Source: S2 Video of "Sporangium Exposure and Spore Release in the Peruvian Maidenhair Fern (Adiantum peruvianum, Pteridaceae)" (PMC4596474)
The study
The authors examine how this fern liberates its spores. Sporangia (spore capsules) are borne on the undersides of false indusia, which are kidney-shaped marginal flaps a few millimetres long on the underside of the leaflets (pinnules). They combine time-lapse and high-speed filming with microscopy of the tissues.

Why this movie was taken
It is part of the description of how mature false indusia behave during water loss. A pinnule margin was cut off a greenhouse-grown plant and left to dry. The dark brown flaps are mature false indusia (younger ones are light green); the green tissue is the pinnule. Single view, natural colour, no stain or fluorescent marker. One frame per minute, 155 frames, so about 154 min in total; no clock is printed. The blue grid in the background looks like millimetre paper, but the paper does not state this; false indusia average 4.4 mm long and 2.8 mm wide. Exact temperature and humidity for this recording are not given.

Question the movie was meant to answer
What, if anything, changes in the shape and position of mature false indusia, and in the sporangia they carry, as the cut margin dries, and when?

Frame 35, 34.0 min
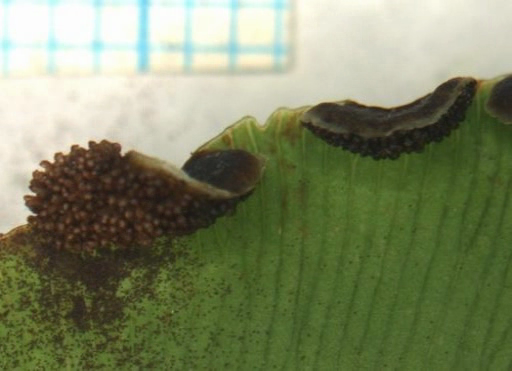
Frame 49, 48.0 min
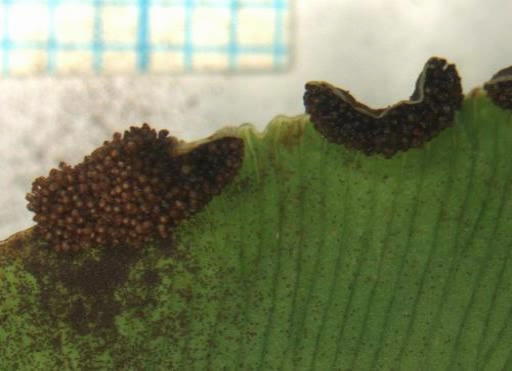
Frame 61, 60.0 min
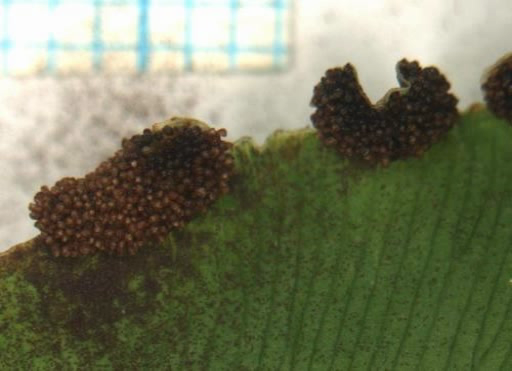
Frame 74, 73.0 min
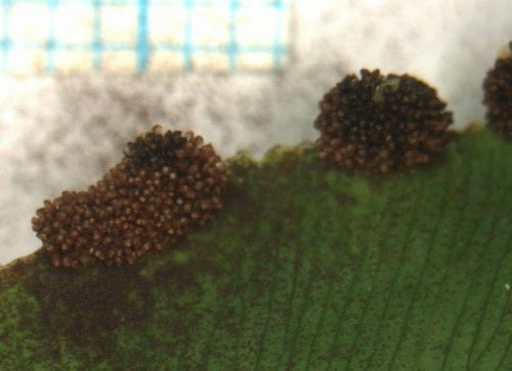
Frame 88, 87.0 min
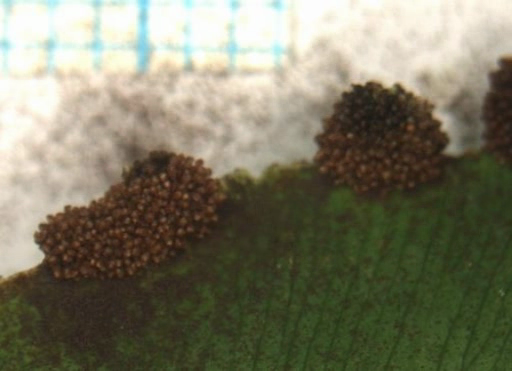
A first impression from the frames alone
Sporangia pale as a front that reaches the free rim last, although the rim lifts first. Seen: on the smaller flap, paling starts next to the lamina at about 50 min, takes up about half the dome by 87 min and leaves a dark cap at the rim until about 109 min. The larger flap's last dark patch is also at its outermost end. Established: fern sporangia open as annulus cells lose water. Inference: the colour front probably tracks drying and opening. Its order contradicts simple exposure order across the flap. Younger sporangia near the rim, a vein-linked order, or humid air where the curled rim crowds them could each set it.

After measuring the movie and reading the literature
Fern spore capsules at the rim empty last
In two of two maidenhair fern flaps in one movie, the dark spore capsules turned brown last at the curled rim; why is not settled, and neither a visible difference in ripeness nor tighter packing of the rim could be measured.

Needed but not done: humidity near the capsules, capsule stage in sections, and flaps pinned flat. A packing measurement came out against the crowding idea. What follows is therefore an observed order with an open cause.

Seen. Capsules of this fern are dark when full and brown when emptied, as the source paper labels them. In 2 of 2 whole flaps of this movie the last dark patch lies at the curled rim. In the smaller flap, base points are brown by about frame 71 and rim points at about 100; a second method agrees overall (-0.65, n=55), but not significantly in the central columns alone (n=32, p=0.17), and red level alone shows no trend. The flanks pale early too. The cap browns between about frames 108 and 140 while the base changes little, against lighting or viewing angle. In the larger flap most capsules had paled before tracking began; the rest are rim-last, but along its length the end that opens first pales first. In other movies it repeats in 0 of 4: S1's ripe capsules pale almost together, and three are not testable.

Exposure order. In the small flap the first capsules seen are dark, and base rows seen later brown sooner. This goes against visible exposure as the whole cause, but hidden from the camera is not sheltered from air.

Age. S1's rim capsules are yellow-green before release, and Fig 3A shows young flaps dark at the connection line and green at the rim. Both favour a base-to-rim age gradient. Yet before paling, the small flap's rim-side and base-side capsules have the same colour (R/G 1.01-1.08), where the same measurement finds S1's gradient (1.05 to 1.34). Small age differences could escape it.

Drying geometry. Figure 2C, one detached flap, is empty at rim and sides and full towards the connection line, the reverse of the movie's base-rim order. That suggests the order depends on how the flap lies. But it is one still, its history is unknown, and capsule density is about equal in cap and base, so crowding has no measured support.

I put drying geometry at about 42% and age at about 35%; both may act together. The paper shows a partly emptied flap but, in the text I read, no order for attached flaps; five searches found none. The result is a modest new case of capsules emptying as they dry, in two flaps. Pinned-flat against free flaps from one margin, with capsule stage scored first, would separate the causes.

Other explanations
1. Developmental gradient, youngest at the rim (about 35%).
FOR: in S1 rim capsules are yellow-green and the rest dark before release. Fig 3A: young flaps are dark at the connection line and green towards the rim. Figs 1C and 3C: some opened flaps keep green at the rim or tip. The last capsules in the main movie look olive for a while.
AGAINST: no rim-base colour difference before paling in the small flap; the cap ends near the base hue; Fig 2C. Colour can miss small differences in ripeness, so this is not excluded.

2. Simple order of exposure as the whole cause (about 12%).
FOR: along the large flap, the end that opens first pales first.
AGAINST: in the small flap the first capsules seen are dark (R/G 1.03 at frame 36), while base rows that come into view at about frames 56-59 are brown by 66-68. Being seen is not the same as being in dry air, and backward tracks bunch at the edge.

3. Water supply or vein-linked order (about 6%): veinlets enter at the connection line (Fig 3B), so base capsules should dry last; the opposite is seen. But Fig 3D shows degraded tissue there, which could cut supply. Not tested.

4. Viewing angle, focus or exposure (about 5%): against, checks.

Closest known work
PMC4596474 (source, opened): nearest. Same: dark-full to brown-empty change on drying, and a partly emptied flap (Fig 2C). Differs: no time order in the text read, and Fig 2C shows rim and sides emptied before the base. Left as new: the timed base-and-flanks-first, rim-last order in two attached flaps.

PMC9100820 (Pteris multifida sporangium development; opened, keyword search only): no passage on order within a sorus found.

PMC12386787 and PMC3560248: openings seen in search only; different questions.

Five searches found no report of release order across a false indusium. Older fern morphology literature is outside this collection.

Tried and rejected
- Packing density as a sign of crowding: no consistent cap-base difference.
- Red level alone in the small flap: no trend.
- First S1 radial profile: wrong centre; redone in a check.
- Backward tracking to first exposure: tracks collapse onto the lower edge before about frame 40; indicative only.
- Background darkening as a clock for cap release: boxes change little after frame 73; not used.
- Dark-speck counts: usable at the large flap up to frame 18 (140 px at frame 7, 443 at 14, 731 at 18; control 2-6), but starting from 92 px at frame 1; failed at the small flap and later where the deposit merges.

